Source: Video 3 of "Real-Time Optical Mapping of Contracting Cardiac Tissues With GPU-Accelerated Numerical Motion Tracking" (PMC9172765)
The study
The authors test five graphics-processor motion-tracking algorithms on fluorescence videos of moving heart tissue, comparing speed and accuracy. Tracking estimates how each pixel has shifted relative to a reference frame, then warps the video to compensate.

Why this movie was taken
It is an example recording from a low-cost camera. An isolated rabbit heart, without contraction-blocking drugs, is stained with the voltage-sensitive dye Di-4-ANEPPS, whose measured fluorescence falls when tissue depolarizes. It was probably imaged with an IDS µEye camera at 447 fps, 320 × 500 pixels. Early frames show 'Original Recording' (left) and 'Motion Compensated' (right), in raw greyscale brightness. Later frames show 'Normalized Original' (left) and 'Normalized Tracked' (right), where each pixel is rescaled over time; darker means lower relative fluorescence. Tracking used the Farnebäck algorithm. The text cites this video alongside ventricular fibrillation, but the rhythm is not labelled in the frames. Playback speed, clock and scale bar are not given.

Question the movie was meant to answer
How do the heart's apparent movement and the fluorescence pattern on its surface compare with and without motion tracking?

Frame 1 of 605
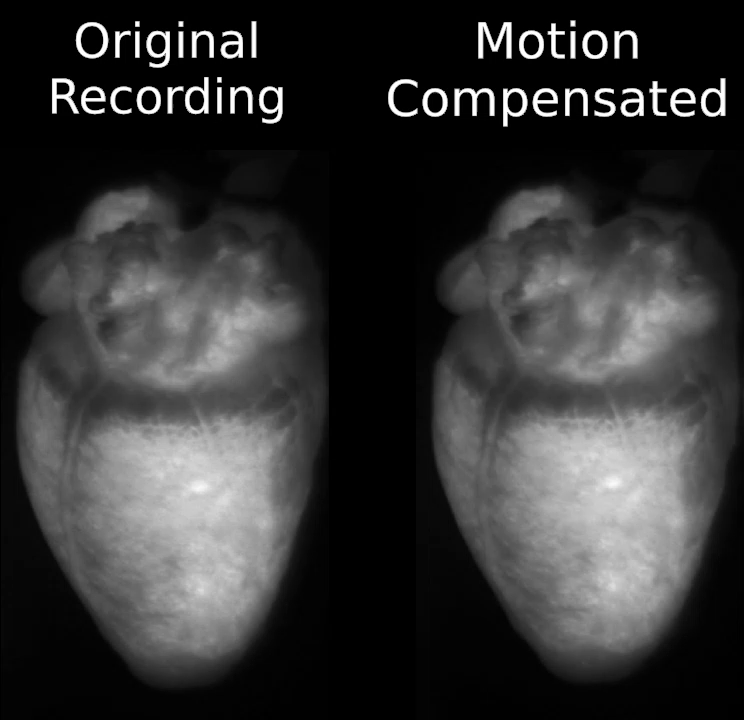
This is an isolated rabbit heart, cut off from its nerves but still able to generate its own rhythm. The ventricles form the cone tapering to the apex. Above them sit the lobed atrial tissue and the roots of the great vessels, separated by a dim band that is probably the atrioventricular groove, where fat and vessels replace well-stained muscle. A branching coronary vessel descends from it over the ventricular wall, probably along the boundary between the ventricles.

In each myocyte, sodium entry depolarizes the membrane, current passes through gap junctions to excite its neighbours, and calcium entry with release from internal stores drives shortening. Di-4-ANEPPS in the membranes reports the electrical step as a small drop in fluorescence. Because no blocker uncouples excitation from contraction here, the muscle can also move beneath each pixel, and bright or dim texture sliding past can mimic a voltage change. Tracking is meant to separate the two.

For now the heart gives only a baseline: both copies show nearly the same shape and texture. The bright ventricular wall probably reflects dye loading, illumination and tissue thickness more than voltage, so one raw frame cannot reveal the contraction phase, a wavefront, or whether the ventricles are fibrillating.

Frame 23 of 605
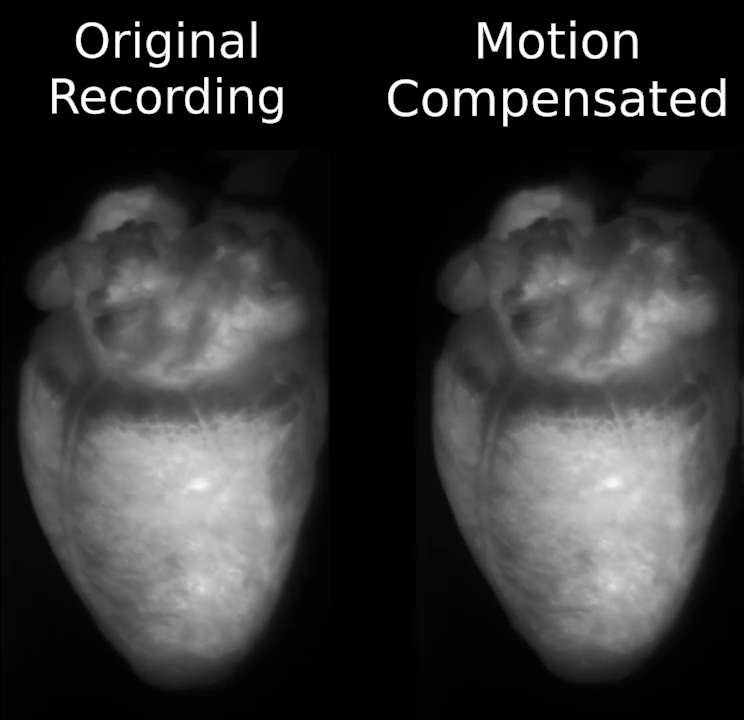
The heart is moving, so at least part of its muscle is probably generating force. In the original recording, the ventricular base and the groove above it shift toward the great vessels, linger there, then return most or all of the way by the current frame. The small appendage beside the atria draws inward and has only partly gone back. The ventricular outline barely changes, so this is not a strong squeeze. Because atria and ventricular base travel together, some of the movement is probably passive: shortening in one region tugs on its neighbours, or the whole organ swings on its attachment at the vessels.

In the compensated copy, the bright ventricular spot and coronary branches stay almost in place, so tracking is following the same patches of muscle. No voltage wave stands out in the raw brightness, as expected for Di-4-ANEPPS's small fractional change. This weak motion would fit uncoordinated, fibrillating ventricles, but also a weak regular beat; one out-and-back excursion cannot decide.

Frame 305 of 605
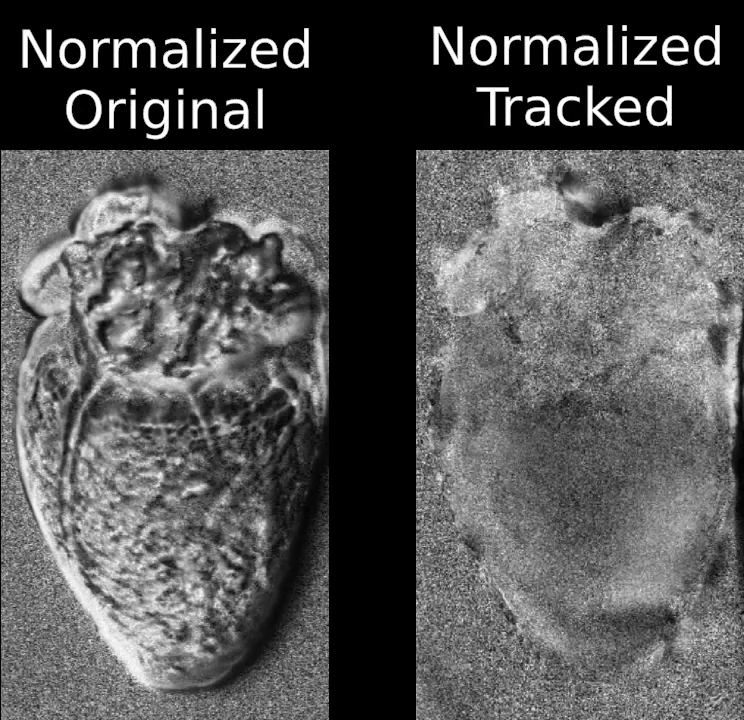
The ventricular surface is in different electrical states at once. In the tracked view, a broad area from the base down the central wall has low fluorescence, so its membranes are probably depolarized. A brighter patch of lower free wall, away from the branching coronary vessel, is probably nearer rest, and a second dark band lies close to the apex. This patchwork fits separate or re-entrant waves, as in fibrillation, but a single activation or recovery sequence could also produce it. One frame gives no direction, and the apical band and dark rims may include tracking error.

The raw heart kept making small shifts about 16 times a second, at one exposure per frame, while its ventricular outline barely changed. That is far faster than a normal beat and suggests fast, weak ventricular contractions, with passive swinging as part of the motion. The display has now restarted the same recording as normalized brightness, so this section shows the electrical side of those movements.

The untracked view hides the pattern beneath displaced muscle texture and vessels. One ventricular border is bright and the opposite one dark, so the heart lies toward the small appendage's side.

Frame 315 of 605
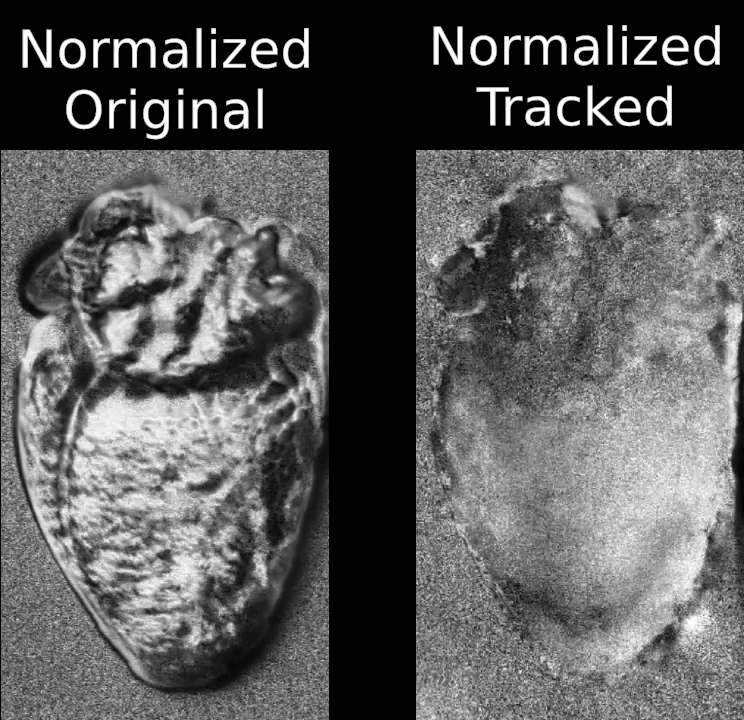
Much of the ventricular wall is recovering while the whole heart shifts toward its great vessels. In the tracked view, the dark central and basal ventricle brightens progressively as the bright lower-wall region seems to extend toward the base, so these membranes are probably repolarizing.

The untracked view shows a mechanical change alongside this. The ventricular base brightens, the groove above it darkens and the appendage's outer rim turns dark, as expected if the base shifts toward the great vessels and the appendage draws inward. Ventricular relaxation or recoil could carry the base and atria together.

The appendage and adjacent atrial tissue darken in the tracked view as this displacement grows, while the opposite atrial lobe hardly changes. This could be a partial atrial depolarization, but dimming that keeps step with movement is more likely left over from motion: tracking alone leaves intensity changes as tissue moves relative to the lights (PMC7264405).

Dark bands remaining near the apex could be late recovery or a new wave. Atria can beat independently during ventricular fibrillation, so the ventricular rhythm stays unresolved.

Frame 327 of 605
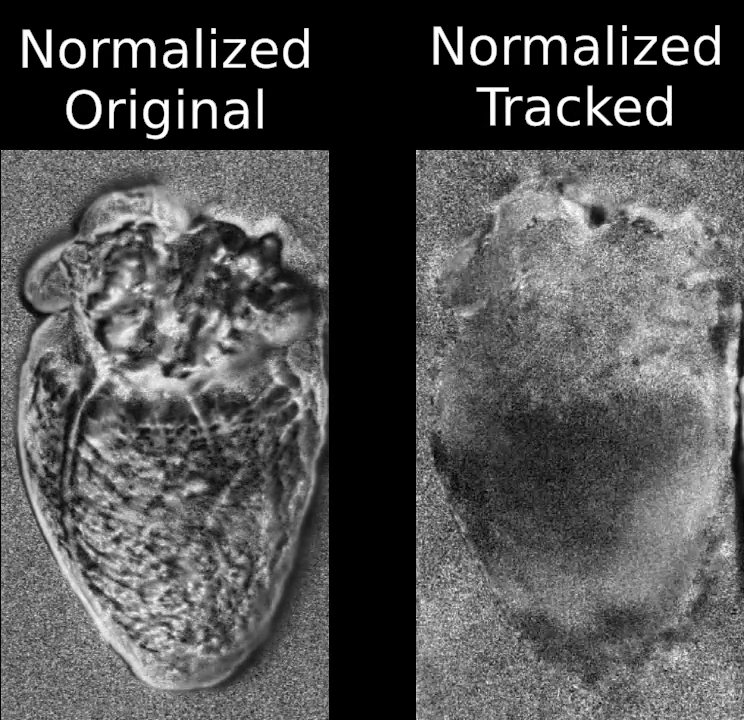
The ventricles are re-excited almost as soon as they recover. In the tracked view, the dark band near the apex grows up the wall on the coronary vessel's side, meets darkening at the nearby basal edge, then spreads across the central wall and base, so I now read it as a new depolarization rather than late recovery. A separate patch on the opposite lower wall darkens early, suggesting more than one surface breakthrough. The lower wall brightens while the base is still dark, and darkness reappears at the apex.

This resembles frame 305, where the previous wave was already fading. If each frame is one camera exposure, the cycle is therefore somewhat longer than 50 ms, still favouring fibrillation or very rapid re-entry; if frames were skipped, conducted beats remain possible.

In the untracked view the ventricular base darkens and the groove brightens, consistent with movement back toward the apex. This begins shortly after the new depolarization, as expected if the excited ventricle shortens, though recoil may help. The appendage region brightens as it moves back, so its earlier dimming may have been largely motion rather than voltage.

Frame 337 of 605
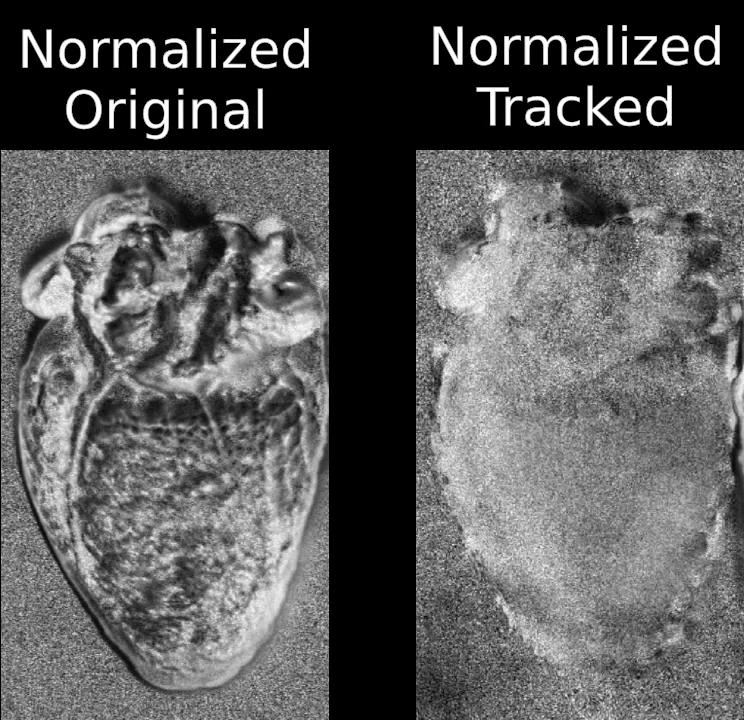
The ventricles are repolarizing, and the order of recovery retraces the last wave. In the tracked view, the wall on the coronary vessel's side brightens first, then the central wall. The base remains faintly darker toward the opposite side, so tissue excited early is recovering early. If each frame is one exposure, most of this fade takes about 20 ms, much quicker than a normal rabbit ventricular action potential and consistent with the shortened ones of fibrillation or rapid re-entry.

The apical darkness I flagged has weakened rather than climbed the wall, so it has not yet become another wave; the cycle is not an exact repeat.

The appendage brightens strongly just as it swings furthest back toward the apex, so motion probably contributes and atrial repolarization is uncertain. Dark patches appear at the edge of the opposite atrial lobes, but those lobes do not darken as a whole and the patches have sharp borders beside folds, which suggests tracking error. In the untracked view, atrial texture rearranges while the ventricular base stays dark, so displaced tissue still hides most of this recovery.

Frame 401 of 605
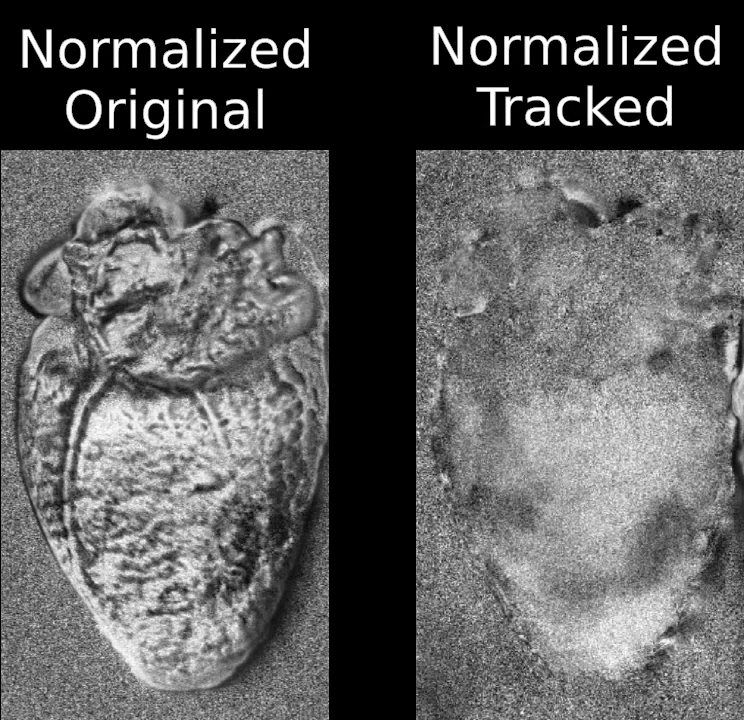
The ventricles keep re-exciting themselves, and each new wave enters in a similar way. In the tracked view, a dark area appears low on the wall opposite the coronary vessel, a second follows on the central wall beside the vessel, and darkness then covers the base and centre while the lower wall brightens. The wall recovers, two smaller areas appear on the same sides, and a broad central area darkens again and fades. By now two fresh patches flank the lower wall, joined by a faint arc below the bright, repolarized centre. At one exposure per frame, the central wall fires about every 63 ms, with the opposite lower wall roughly 10 ms ahead. The rate fits fibrillation, which averages 15 ± 4 per second in contracting rabbit hearts (PMC7264405); the repeated entry suggests a briefly stable source, perhaps re-entry.

The atria depolarize as a whole once, midway: the tissue near the great vessels darkens first, the central and opposite lobes within about 5 ms, and the appendage peaks last. The opposite lobes are then drawn toward the great vessels 20–30 ms later, probably by their own contraction. The later dimming on the appendage's side accompanies displacement and may be residual motion.

The untracked view now shows the bright centre and the opposite dark patch through the muscle texture, so motion distorts the voltage pattern without always hiding it.

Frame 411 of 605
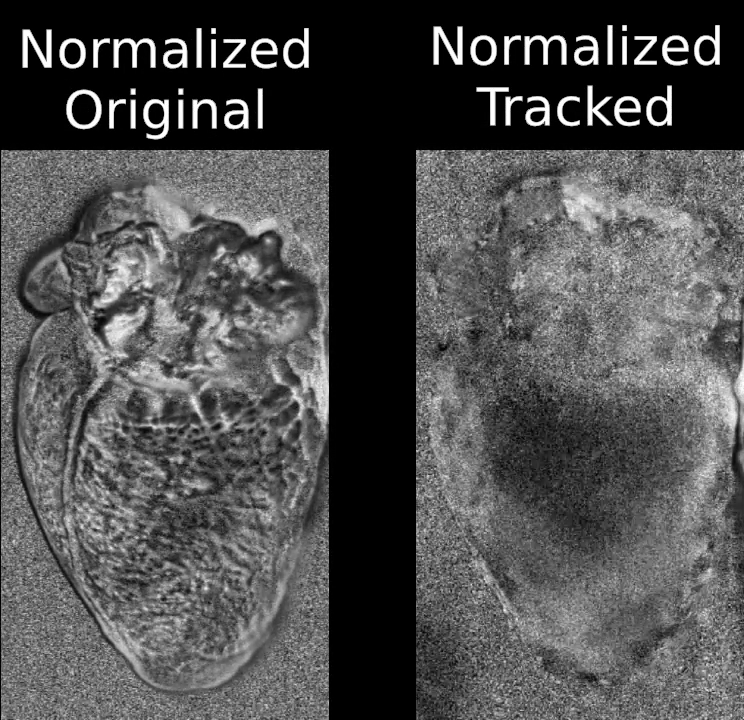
The two ventricular waves spread and merge, and most of the wall is now depolarized. In the tracked view, the patch beside the coronary vessel expands fastest toward the base, while the opposite one extends inward across the lower wall. The bright, still-repolarized corridor between them narrows and closes from both sides, last toward the base on the far side. Such fronts normally extinguish where they meet, because each runs into the other's refractory tissue.

Recovery overlaps with this: the opposite lower patch has already faded while the base and centre are darkest. The apex loses its brightness last, and a faint dark area there may be late activation or the next wave. At one exposure per frame this takes about 22 ms, again fitting fibrillation.

The untracked view follows both patches early, but then the ventricular base darkens, the groove brightens and atrial texture rearranges, probably a shift toward the apex that adds to the voltage darkening and blurs the merger.

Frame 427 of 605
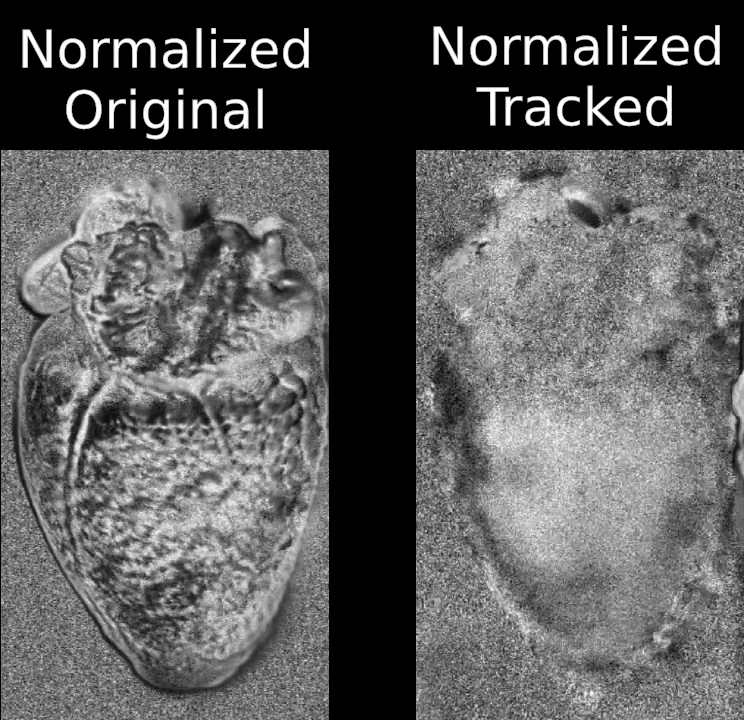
The ventricles recover from the merged wave and are being re-excited from their edges. In the tracked view, the dark base and centre fade quickly and then brighten, so these membranes have repolarized. Meanwhile the faint apical darkness spreads over the lower wall on the coronary vessel's side. A dark patch then appears on the ventricular margin beyond the vessel and lengthens toward the base, so the apical darkness was probably the start of this wave. By now darkness is entering the central wall there, and a second patch has formed on the opposite lower wall.

This resembles frame 401, about 58 ms earlier at one exposure per frame, except that the margin now fires first. Fibrillation remains likely, but re-entry may briefly reuse much of a pathway.

The appendage brightens and stays bright after moving back toward the apex, so its earlier dimming need not have been an atrial depolarization. The untracked ventricular base keeps a dark band although the tracked base has recovered, so displaced tissue there mimics persistent depolarization.

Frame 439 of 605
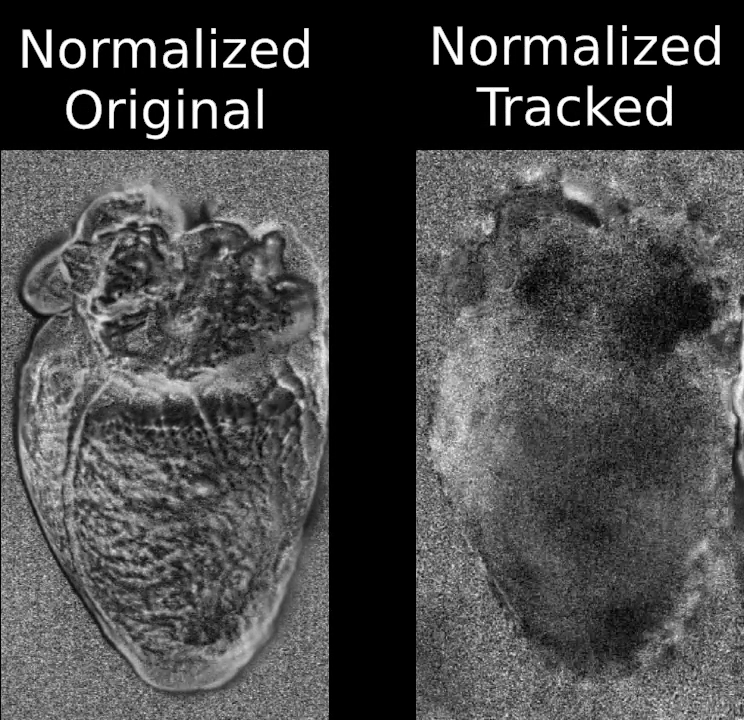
The ventricles repeat the two-wave merger of frames 401 to 411, then the atria activate. In the tracked view, the wave entering beside the coronary vessel spreads across the centre and base while the opposite patch grows over the lower wall. The bright diagonal corridor of repolarized muscle between them narrows and closes, probably because the fronts collide. The margin beyond the vessel, which fired first, has already brightened; the apex darkens late, and the opposite lower wall is starting to fade. This second near-match, about 60 ms later at one exposure per frame, favours a briefly stable re-entrant route, although fibrillation can organize this way for a few turns.

Atrial darkening starts near the great vessels, then quickly involves the central and opposite lobes, with the appendage only weakly dim. Because the untracked atria also darken, depolarization is likely. It comes about 180 ms after the previous broad atrial darkening, nearly three ventricular cycles, so the two chambers do not share one rate.

The untracked ventricles shift little, letting both patches show through.

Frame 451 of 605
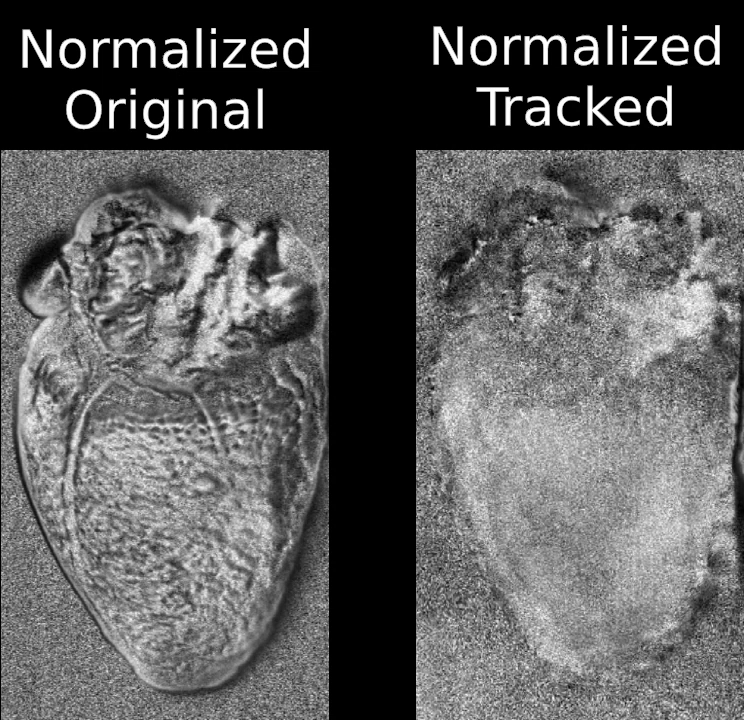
The ventricles repolarize, while the atria go from excitation to contraction. In the tracked view, the opposite lower wall brightens first, and the central lower wall, where the two fronts appeared to meet, is among the last areas to recover. The apical patch fades where it is instead of spreading as it did by frame 427. No clear new wave has entered, but at a cycle of about 60 ms the central wall is not yet due to fire; the thin dark strip on the margin is too close to the moving edge to count.

The atrial wave reaches the appendage late: it darkens as the central and opposite lobes recover, so its weak dimming at frame 439 was early rather than absent activation.

In the untracked view, the opposite lobes deform after their depolarization, drawing toward the great vessels about 20 ms later at one exposure per frame. That delay fits excitation-contraction coupling in the atria. The appendage's rim then darkens and the ventricular base loses its dark band, but the base has made this same trip once per ventricular wave, so ventricular relaxation or recoil is a likelier cause than atrial pull.

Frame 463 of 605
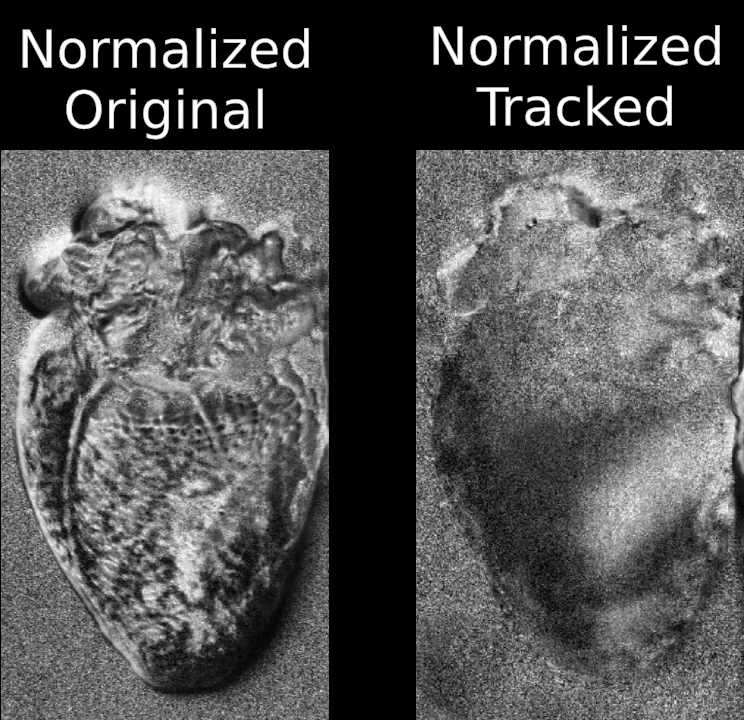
The ventricles fire again on schedule, so the repeating pattern continues. In the tracked view, the wall stays repolarized at first. Darkening then enters the central wall beside the coronary vessel, a little over 60 ms after it did so near frame 427 at one exposure per frame, much like the last turn. The wave spreads across the base and toward the apex, leaving a bright, still-repolarized corridor. The margin beyond the vessel, which fired first last time, now darkens from its basal end at about the same time as the central wall, so the wave's entry has changed; this favours fibrillation with a recurring pattern over a fixed circuit.

The opposite lower-wall band, which led on earlier turns, now follows the central wall and quickly joins the apical darkness, so it could be one wave curling around the corridor rather than a separate breakthrough, as I had assumed.

The appendage brightens, probably repolarizing. The untracked lower wall and apex darken before the tracked copies do, so movement there mimics early depolarization.

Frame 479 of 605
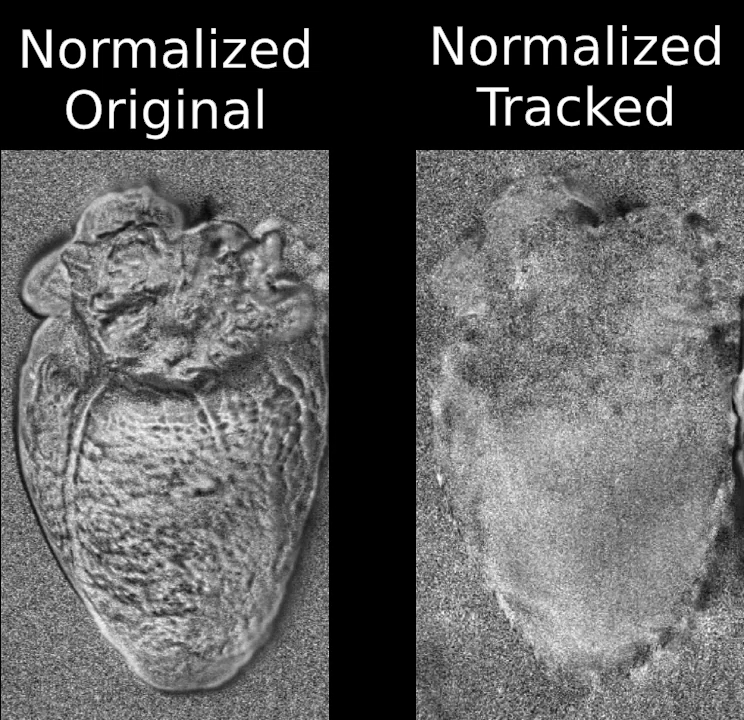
The last wave runs out of excitable muscle, and nearly the whole visible ventricular wall repolarizes. In the tracked view, the bright corridor narrows from both flanks and is gone within about 11 ms, at one exposure per frame, probably because the wave's two arms collide. The margin beyond the coronary vessel brightens first, then the apex and lower wall. The former corridor, excited last, recovers last and stays faintly dim. No rotating core is visible, so if re-entry drives the next turn, its path probably lies deeper or on the hidden side. A brief, nearly quiet surface does not rule out fibrillation.

The atria and the tissue near the groove dim slightly at the end as the heart moves, so residual motion is likelier than a new atrial activation.

In the untracked view, the ventricular base first darkens, as if shifting toward the apex. It then loses that band, and the groove darkens, without a clear atrial wave. Atrial pulling therefore cannot easily explain this return, and elastic recoil or ventricular force probably contributes.

